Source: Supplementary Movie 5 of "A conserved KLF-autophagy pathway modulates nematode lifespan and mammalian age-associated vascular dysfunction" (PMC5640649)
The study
The authors change the levels of Kruppel-like transcription factors (klf genes) in the nematode C. elegans and test what this does to lifespan, autophagy and signs of ageing, including movement.

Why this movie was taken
It is one of six recordings of crawling, from wild-type (N2) and klf-3 overexpressing worms aged 1, 5 and 9 days. This one is listed as a klf-3 overexpressing worm aged 5 days; the transgene is driven by about 2.5 kb of the putative native klf-3 promoter. Single panel, greyscale transmitted-light view through a stereomicroscope; no fluorescent marker is shown. The worm was placed on a fresh agar plate without bacterial food. An automated tracker with a motorised motion system recorded at 2 images per second for 2 min, so background shifts may come from the tracking. The methods say the first 30 s were discarded; whether this applies to this file is unclear. No clock or scale bar is printed.

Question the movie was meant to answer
How does a klf-3 overexpressing worm of this age move on an agar surface without food, and how fast?

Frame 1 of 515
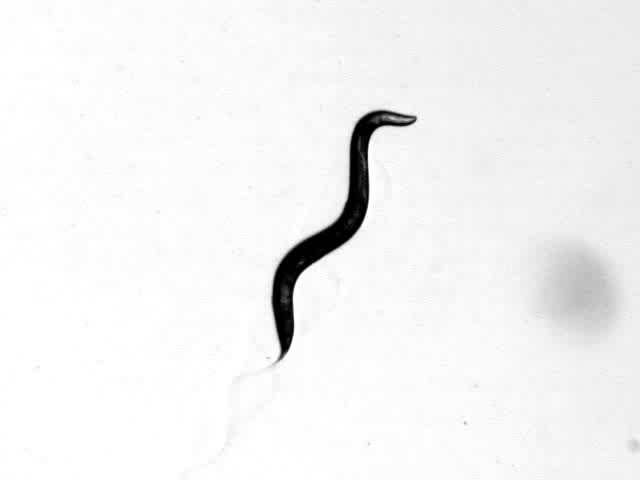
This adult hermaphrodite crawls on its side by passing dorsoventral bends along its body. In C. elegans, cholinergic motor neurons contract the body-wall muscle on one side while GABAergic neurons relax the opposite side, and stretch feedback helps each segment follow the bend ahead of it. B-type motor neurons drive forward crawling, A-type backing. The cuticle and internal pressure act as a skeleton, and the thin water film presses the worm to the agar so that bends become thrust.

The animal carries extra klf-3 under its own promoter. The test is how well nerve and muscle still work on day 5, when movement in wild-type worms is usually starting to decline; better-maintained autophagy might slow that loss. Without food, worms typically search, mixing forward runs with reversals and turns.

Here the worm holds a smooth S-shaped posture, with a sharp bend just behind the paler head, where the pharynx lets light through, and gentler bends toward the tapered tail. The dense trunk is mostly intestine and gonad. A faint sinuous groove trails from the tail, so it has probably just crawled forward, head leading, with the body following its own path. Opposing muscles can clearly still bend it deeply, but one frame cannot give speed.

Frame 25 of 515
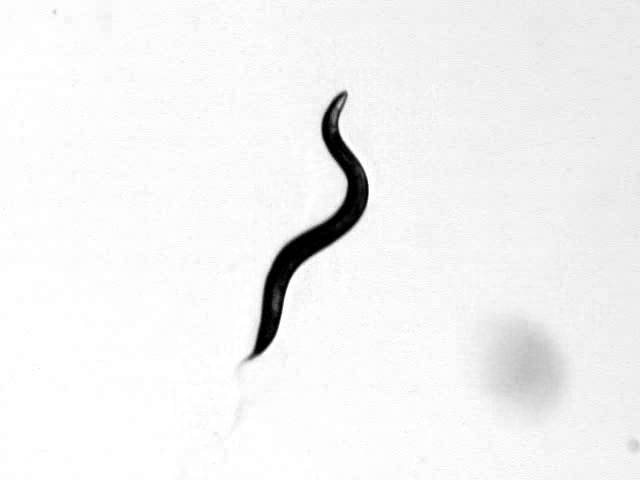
The worm makes a sustained forward run, sending about one full bending cycle from head to tail without reversing, which confirms that the paler end leads. Its head swings over to the other side, then begins to swing back. The bend that lay just behind the head in the previous frame now lies in the rear half, and a new one forms at the neck. Head motor circuits probably start each bend, and B-type motor neurons pass it rearward through stretch feedback, so neuromuscular coordination is intact along the whole body.

Judged against the plate, because the tracker recentred the animal late in the interval, the worm gains only about a quarter of its length, and the tail extends its groove. The bends also slide backward over the agar, so my earlier "following its own path" was too strict. Weak grip on a fresh surface could waste thrust this way. The frame timing is too uncertain to give a speed, or to credit klf-3.

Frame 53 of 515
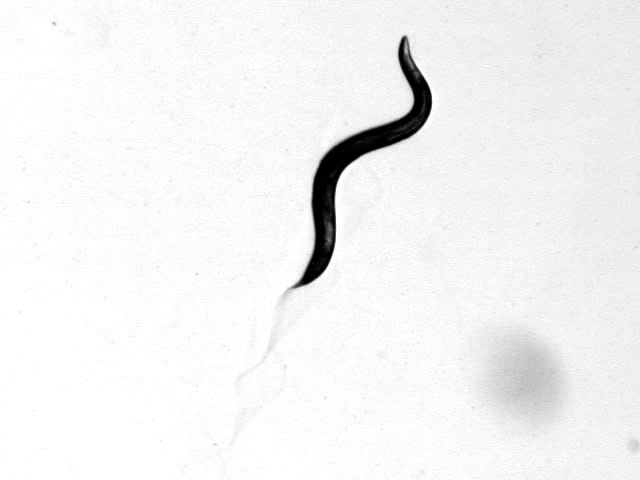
The worm keeps running forward without a reversal or a turn. Its head first bends sharply to one side and stays there while the body advances more slowly, then it swings to the other side as the run picks up. Head motor neurons such as SMD and RMD, known to control head bending, probably launched this bend. By the end the earlier neck bend has travelled to mid-body, with an opposite bend formed at the neck, so opposing muscles still switch on and off in sequence along the body.

The wave covers a little over four-fifths of a bending cycle, so the head's hold makes this cycle only modestly longer than the last. Against the plate the animal gains nearly 30% of its length at an unchanged average pace, which makes each full bend yield slightly more ground than before; better grip is one possible reason. Slip remains: a faint curved track lies beside the trunk, where an earlier bend pressed the agar before the body slid off it. So some of the limit on its speed here is probably traction, separate from nerve or muscle ageing.

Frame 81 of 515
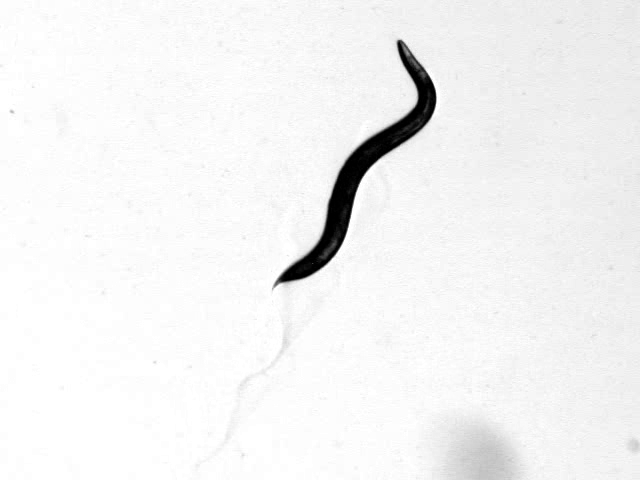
The worm keeps running forward and completes one full bending cycle without pausing or reversing. Its head bends to one side and the bend deepens at the neck. The tip then curls the other way while that neck bend is still present, so each reversal starts at the nose and spreads backward. The bend at the neck in the previous frame ends near the tail, and the starting posture is almost restored, showing that the head rhythm and its transmission to the trunk both repeat reliably.

The sharp neck bend flattens as it reaches mid-body, a head-to-tail decline common in crawling worms; stiffness of the thick trunk or weaker muscle drive could contribute.

Against the plate, the animal gains nearly a third of its length, about half the distance between successive same-side bends, and the bends still slide rearward. The better yield per bend I inferred earlier has therefore not lasted, so slip again probably limits its progress.

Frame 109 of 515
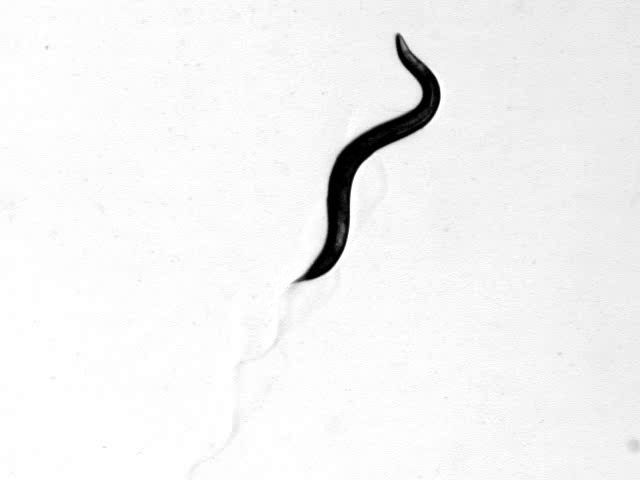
The worm has settled into a steady forward gait. It completes another full bending cycle in about the same number of frames as the last one, without a pause or reversal, and ends in nearly the same posture. The longer cycle two notes ago, when the head held its bend, was therefore probably a brief delay in the rhythm, not the worm's limit. The rhythm's source isn't visible, but repeating it this evenly requires motor neurons and muscle to alternate reliably. The nose again leads each switch: the head bends sharply to one side, then the tip curls back while that bend moves into the neck and trunk.

The worm gains just over a third of its length, its best cycle so far. Slip still costs it ground. A neck bend leaves a curved mark in the agar; as the bend passes into the rear half, it becomes shallower and slides backward and inward off the mark, by about a quarter of the body length before it reaches the tail. One worm cannot show whether klf-3 preserves the rhythm.

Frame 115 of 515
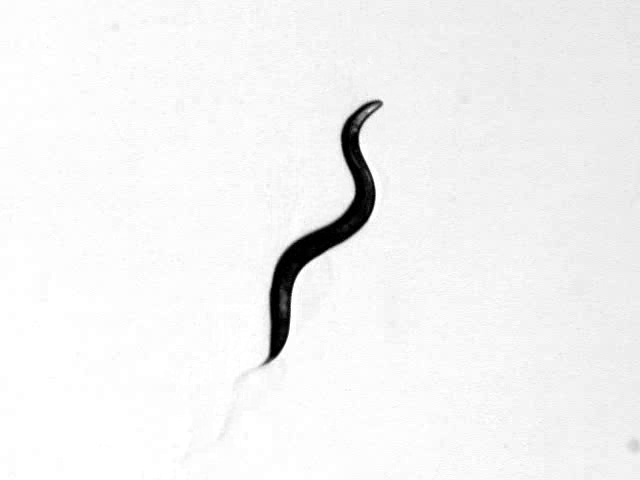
The worm is still running forward and is now starting the next bend, with its head muscles handing contraction from one side to the other. The nose straightens first, then swings across and curls the other way, and the turn deepens until a new bend sits just behind the pharynx. Meanwhile the bend from the neck moves back by about a tenth of the body length, and the tail-end curve flattens as it runs off the tail. Front and rear therefore hold opposite muscle states at the same moment. That fits a wave passed along the body, probably by B-type neurons and stretch feedback.

The animal seems to drop backward only because the tracker recentred it: bends still travel tailward and the groove behind the tail lengthens. Against that groove it gains roughly 5–10% of its length in about a fifth of a cycle, close to the earlier rate per cycle, so the gait and its imperfect traction look unchanged.

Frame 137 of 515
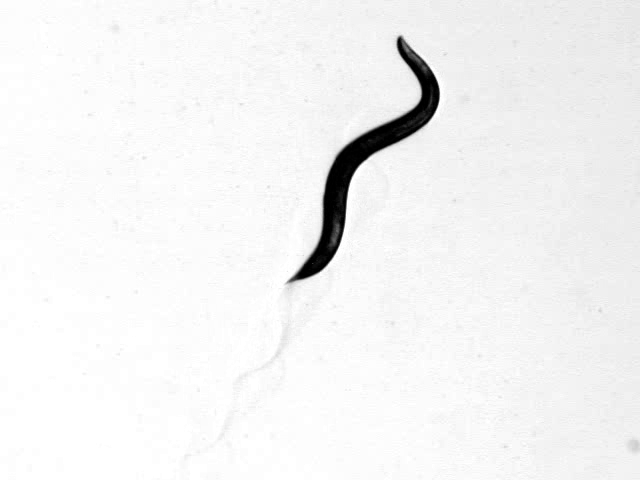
The worm keeps running forward, and its head and trunk now differ clearly in timing. The head stays bent to one side while the neck bend deepens. The nose then flips across within a few frames, and the new bend widens behind it as the head pushes on. Throughout this hold the trunk wave keeps moving tailward and the tail advances at a nearly even pace, so thrust does not pause with the head. Work in other worms suggests that head bending switches abruptly once a bend sensed by proprioception passes a threshold; that would fit this hold-and-flip pattern, with SMD and RMD neurons as likely drivers.

Against the still plate, the worm gains about a quarter of its length in well under a full cycle, at least matching its best earlier yield per bend. Faint curved marks beside the trunk show that bends still slip. It has not reversed or turned sharply in any interval so far, despite the lack of food.

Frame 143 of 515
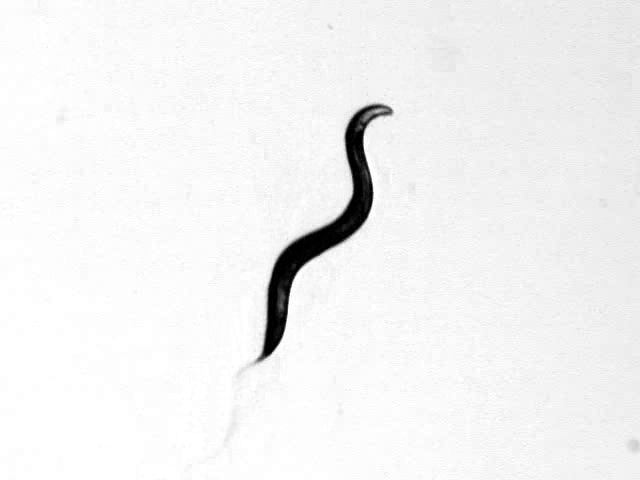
The worm is still running forward and is handing the head bend over to the opposite side. Its nose straightens, crosses the midline, then curls until a tight new bend sits at the pharynx. The old neck bend stays on its original side as it moves tailward by roughly a tenth of the body length, while the last bend flattens off the tail. The head and neck muscles must therefore be contracting on opposite sides at once.

This time the nose sweeps across fairly steadily with no hold, so the hold-and-flip in my last note is not a fixed feature of this gait. That doesn't rule out a threshold switch in SMD and RMD: muscle that tenses gradually against body stiffness and surface drag could smooth an abrupt neural switch.

The tracker recenters the animal again. Against plate marks, the tail gains about 8% of body length, and the neck bend slips slightly backward and inward, so pace and traction look unchanged.

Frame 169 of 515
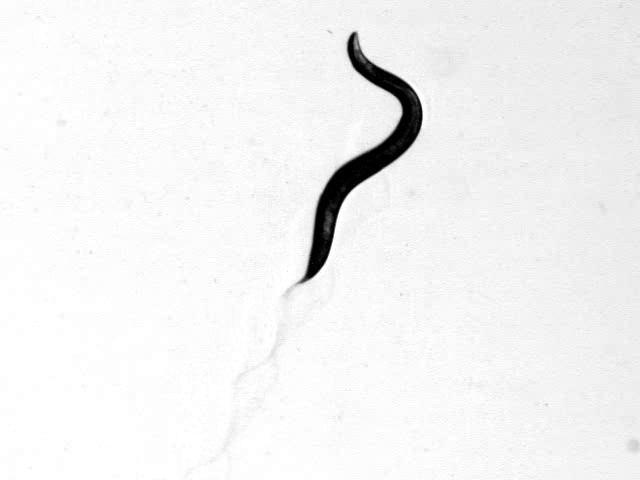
The worm keeps running forward through almost a full bending cycle, and its two bends now differ in both depth and grip. The nose crosses over and the head muscles keep pulling to the same side until the front third folds into a deep hook; then the nose flicks back, so the hook is an exaggerated head swing rather than an omega turn or reversal. SMD neurons, known to set head-bend depth, may have fired longer here. That could begin a gradual change of heading, but the movie doesn't yet show one.

With the plate still, the hook stays nearly in place while the body feeds through it, whereas the shallower opposite bend slides rearward from neck to rear trunk. Slip therefore varies from bend to bend, and a deep bend probably braces better against the agar. The worm still gains only about a quarter of its length, so the firmer hold has not clearly raised progress over the whole cycle.

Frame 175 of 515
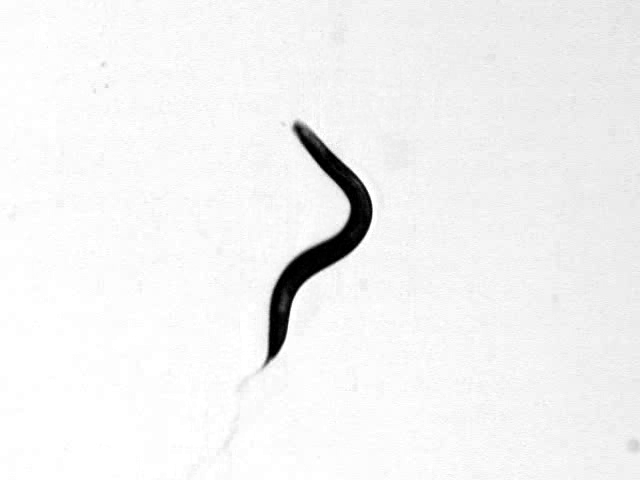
The worm abandons the head bend it had just begun. In earlier cycles a newly curled nose deepened into the next neck bend, but here the curl relaxes over several frames. The nose then swings back across, fastest at the end, leaving the head almost straight and pointing toward the side of the last deep hook. The head muscles probably relaxed, or the opposing set was re-engaged early, through SMD or RMD activity; work in other worms links such extra head swings to exploration and steering. So the nose's flick back in the last note had not secured the next bend.

The trunk wave continues tailward, so this is not a reversal. Allowing for tracker recentring, the tail advances about 4% of body length and the nose mainly moves sideways. The large bend slips slightly backward, so even a deep bend's hold is temporary. The rejected bend may bias heading toward the hook side, but no sustained turn is visible yet.

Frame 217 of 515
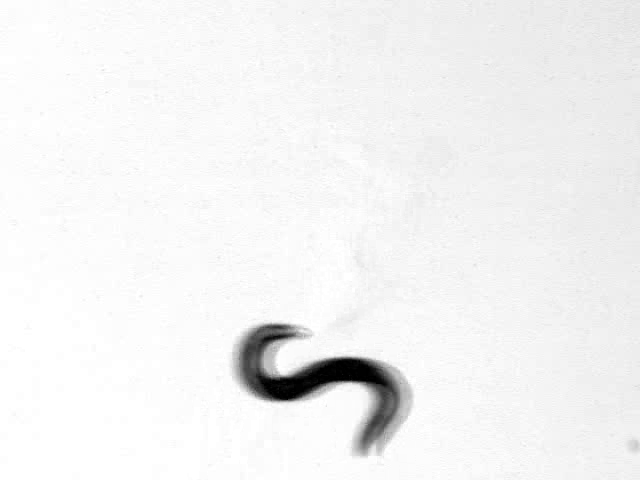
The worm switches from its long forward run to a sustained reversal, the first so far, with its whip-like tail now leading. Backing begins almost at once: the head curls briefly and is drawn back as the trunk withdraws. Bends then travel from tail to head, and the head trails a fresh groove over ground the body has left. In C. elegans, AVA, AVD and AVE interneurons start such backing through A-type motor neurons while the forward circuit is suppressed; the lack of food probably makes it more likely, though a touch or other stimulus can't be excluded. The abandoned head bend in the last note may have been a prelude to this rather than steering.

The tail curls into a deep hook, and the body feeds backward through it until that bend reaches the neck. This bend barely slips, and the worm backs nearly a full body length along its path, about one and a half times as fast per frame as when going forward, so its forward pace was not a fixed limit of grip or muscle. The hook also swings its backward path sharply sideways. Tracking blur hides the fine posture at the end, and no omega turn is visible yet.

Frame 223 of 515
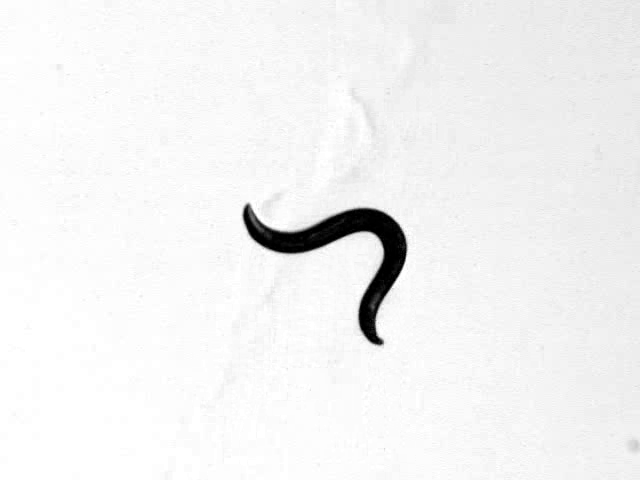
The worm continues to reverse. Its tail starts a new bend while the last one runs off the head, so the backing wave still travels tail to head and A-type motor neurons probably still drive it. The deep hook at the head opens into a shallow curve as the body withdraws through it, leaving the groove's end beside the nose. The middle bend moves headward, and the straight tail tip curls to the opposite side. Head muscles are therefore releasing their bend while tail muscles build a new one.

The tracker recentres the animal, which hides its backing; allowing for that, the worm backs a little over a tenth of its length in these few frames, so it keeps the brisk pace of the earlier reversal. The bends shift slightly headward over the agar as the body feeds through them, so grip is good but not complete. The hook opened instead of folding head onto body, so this is not an omega turn.

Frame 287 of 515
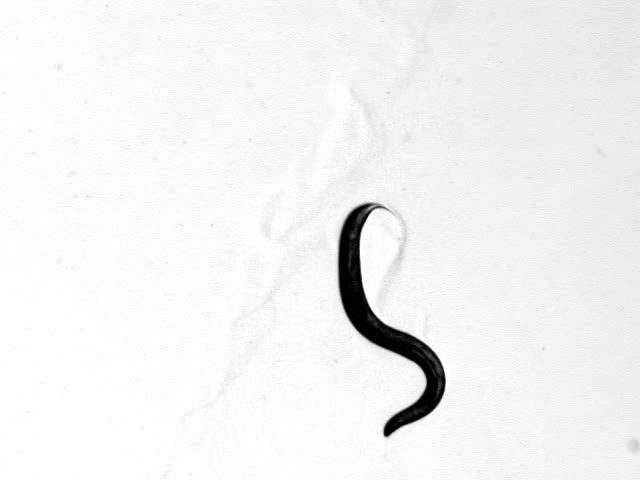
The worm ends its reversal with an omega turn and runs forward on a new heading. It first backs another quarter of its length, leaving a mark where its head lay; the trunk bend nearest the head holds its place, reaches the head and deepens until the head folds onto the trunk. The open hook in my last note was therefore only a prelude. Drive then probably passes from A-type to B-type motor neurons: the head slides along the trunk and past the tail, and the tail retreats out of its own hook. In other worms, SMD and RIV neurons help make such folds, usually ventrally; the side isn't visible here.

The paler end leads out and the whip-like tail leaves last, confirming head identity. The head now points more than a right angle away from its earlier direction.

The loop barely slips, and its groove shows the tail roughly following the body's path. Along that path the worm advances about three quarters of its length in some 45 frames. The first half of this exit is about as fast as the reversal, and the rest falls back to ordinary forward pace. Day-5 muscle thus still allows extreme bending and a short, brisk escape from the fold.

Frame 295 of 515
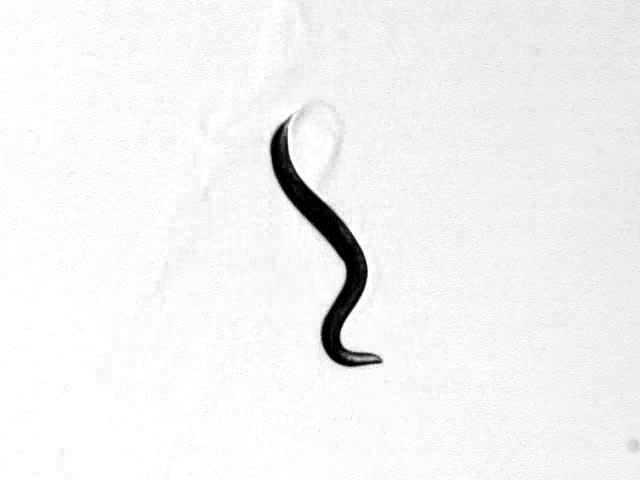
The worm is settling from its omega turn into ordinary forward undulation, still on the new heading. Its head muscles hand contraction to the opposite side: the nose straightens, crosses the midline and curls without a hold, then pushes on to leave a sharp new bend at the neck. SMD and RMD neurons probably drive this switch. Meanwhile the old neck bend flattens as it passes into the trunk, and the tail straightens out of the loop groove it has been following. The extreme one-sided bending has therefore given way to regular alternation, which B-type neurons and stretch feedback could sustain.

Tracker recentring masks the advance; against the groove, the tail gains about a tenth of body length in eight frames. Along the body this is close to the pace of the first forward run, so the burst that carried the head out of the fold is over. The trunk bends shift only slightly inward and backward on the agar while the body feeds through them, so grip is reasonable for now.

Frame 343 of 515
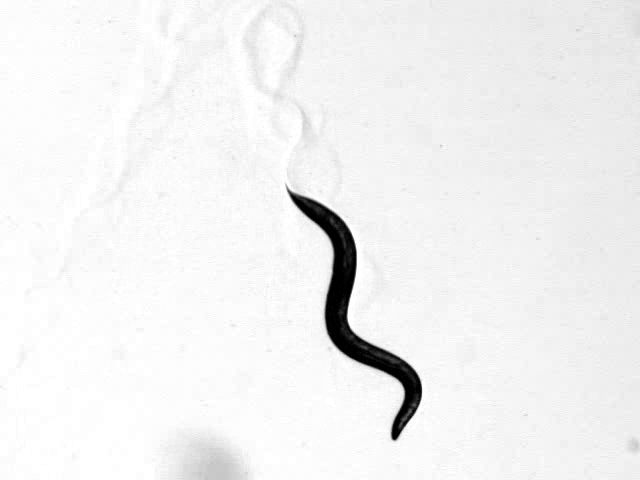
The worm has settled into a steady forward run on its new heading, completing one and a half bending cycles without a pause, reversal or turn. Its posture nearly repeats after about 32 frames, slightly longer than the roughly 28-frame cycle before the reversal. The nose still leads each switch, and each neck bend travels through the trunk to the tail, so the forward circuit recovered its regular alternation soon after the omega turn, with no lasting weakening of the wave.

Against the loop groove, the animal gains a little over a third of its length per cycle, about the best of its first run. Because each cycle takes longer, its pace per frame is essentially unchanged: the rhythm has not quickened, and any advantage lies in ground gained per bend. Slip continues: marks left by earlier bends and the tail's own track cross to form a chain of lens-shaped outlines, showing that the tail does not follow the path of the front body. The straight run carries the worm away from its turning site, as expected of search without food.

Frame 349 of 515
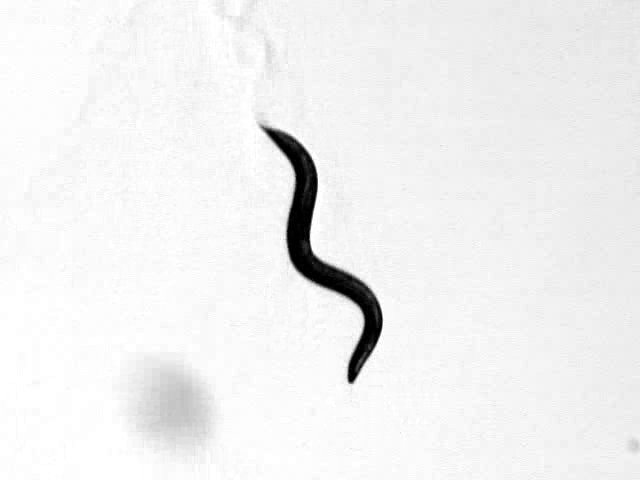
The worm is still running forward, but its head now holds one bend instead of switching sides. The nose stays curled to the same side as it pushes ahead, so the stretch in front of the neck bend lengthens. The muscles on the inside of that curve are probably still contracting, with the handover to the opposite side yet to come; the earlier hold-and-flip pattern may be returning, but no flip is visible.

The trunk bends keep their sides and move only about 4% of the body length tailward, less than the average pace of this run predicts. The wave may have slowed briefly, although six frames are too few to call this fatigue. The brief doubled outline is tracker motion.

Against the plate, as far as recentring allows, nose and tail both advance by roughly that same 4%. The body thus seems to feed through nearly stationary bends, suggesting good grip for now and a modest pace set mainly by the slow wave.

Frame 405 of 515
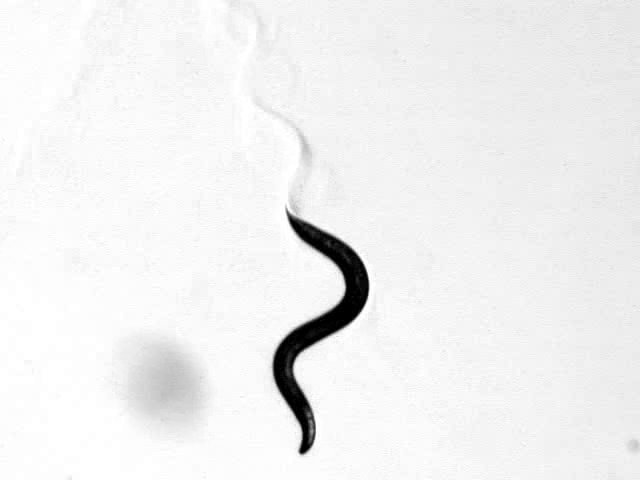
The worm stops travelling, then restarts its forward run, and its head and trunk uncouple during the stop. For roughly the first half of this interval the trunk bends stay fixed and it gains no ground, while the head keeps moving: the nose flicks, the head curls well over to one side, straightens, and its tip flips to the other side. As the head curls, the body slides back by only about 3% of its length, and no backing wave follows. The slow wave in my last note was therefore probably the start of a pause. Forward drive (AVB to B-type neurons) probably dropped without A-type neurons taking over, while head circuits stayed active. In other worms the neuron RIS promotes stops that hold body posture, but activating it also slows head motor neurons (PMC6736843), so the lively head makes a full RIS-type stop less likely; this movie cannot identify the cause.

The run restarts when one head bend deepens into a hook and, this time, is passed to the trunk. The hook never folds onto the trunk, so this isn't an omega turn. It becomes the large mid-body bend and slips back only slightly as the body feeds through it, while the tail follows the groove of the paused body. The worm gains nearly a third of its length in under 30 frames, which argues against lasting fatigue.

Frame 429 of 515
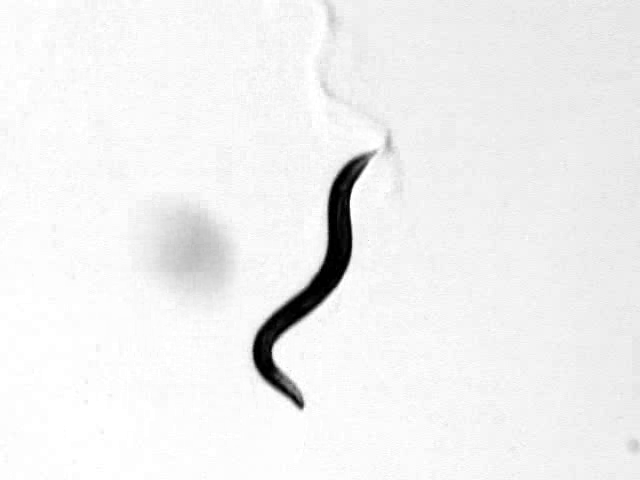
The worm keeps up its restarted forward run without another pause, reversal or turn, so the forward circuit is again sustaining the wave. The hold-and-flip head pattern returns. The nose bends to one side and stays there while the neck deepens almost to a right angle, then flips across within a few frames and pushes a new bend out at the neck. SMD and RMD neurons probably drive this, while the trunk wave and tail advance carry on through the hold.

Against the plate, it gains nearly a third of its length in a little over four-fifths of a cycle, at least matching the pace before the stop, which therefore left no visible deficit.

For the first half of this interval the bends stay almost fixed on the agar while the body feeds through them, so grip is better than in most earlier cycles. Slip then returns: the large bend moves slightly backward as it runs off the tail, leaving a short curved mark outside the tail's path, and the bends ahead of it flatten and slide inward and rearward through the thick trunk. Head bending thus remains stronger than trunk bending, and imperfect grip still probably costs ground.

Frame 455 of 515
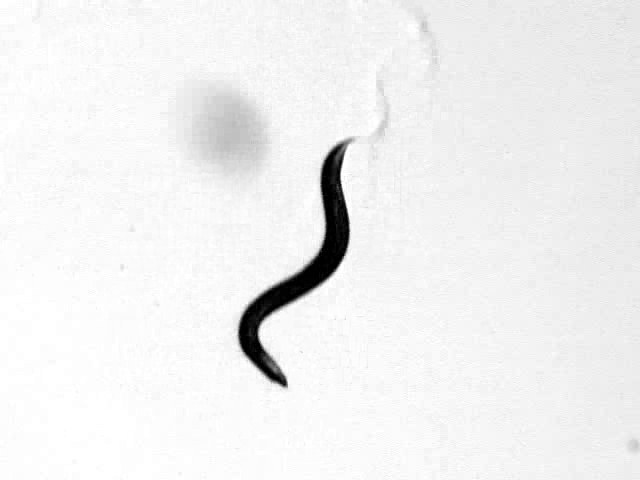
The worm completes a full forward cycle and is now crawling at one of its briskest ordinary forward paces. Its starting posture returns after about 25 frames, slightly sooner than the roughly 28- and 32-frame cycles before and after the reversal. It gains just over a third of its length against the plate. Both rhythm and ground gained per bend have therefore recovered fully since the stop, which further argues against fatigue. Stronger forward drive through B-type neurons probably contributes, but one cycle cannot separate that from better grip.

The head muscles first hand over without a long hold: the nose crosses and curls into a sharp hook. The head then pushes sideways, and the nose tip turns back while the hook stays at the neck, starting the next bend.

The original neck bend becomes shallower as it moves into the rear trunk, sliding backward over the agar by roughly a fifth of body length. Slip thus still wastes over a third of the wave's travel, even in this efficient cycle.

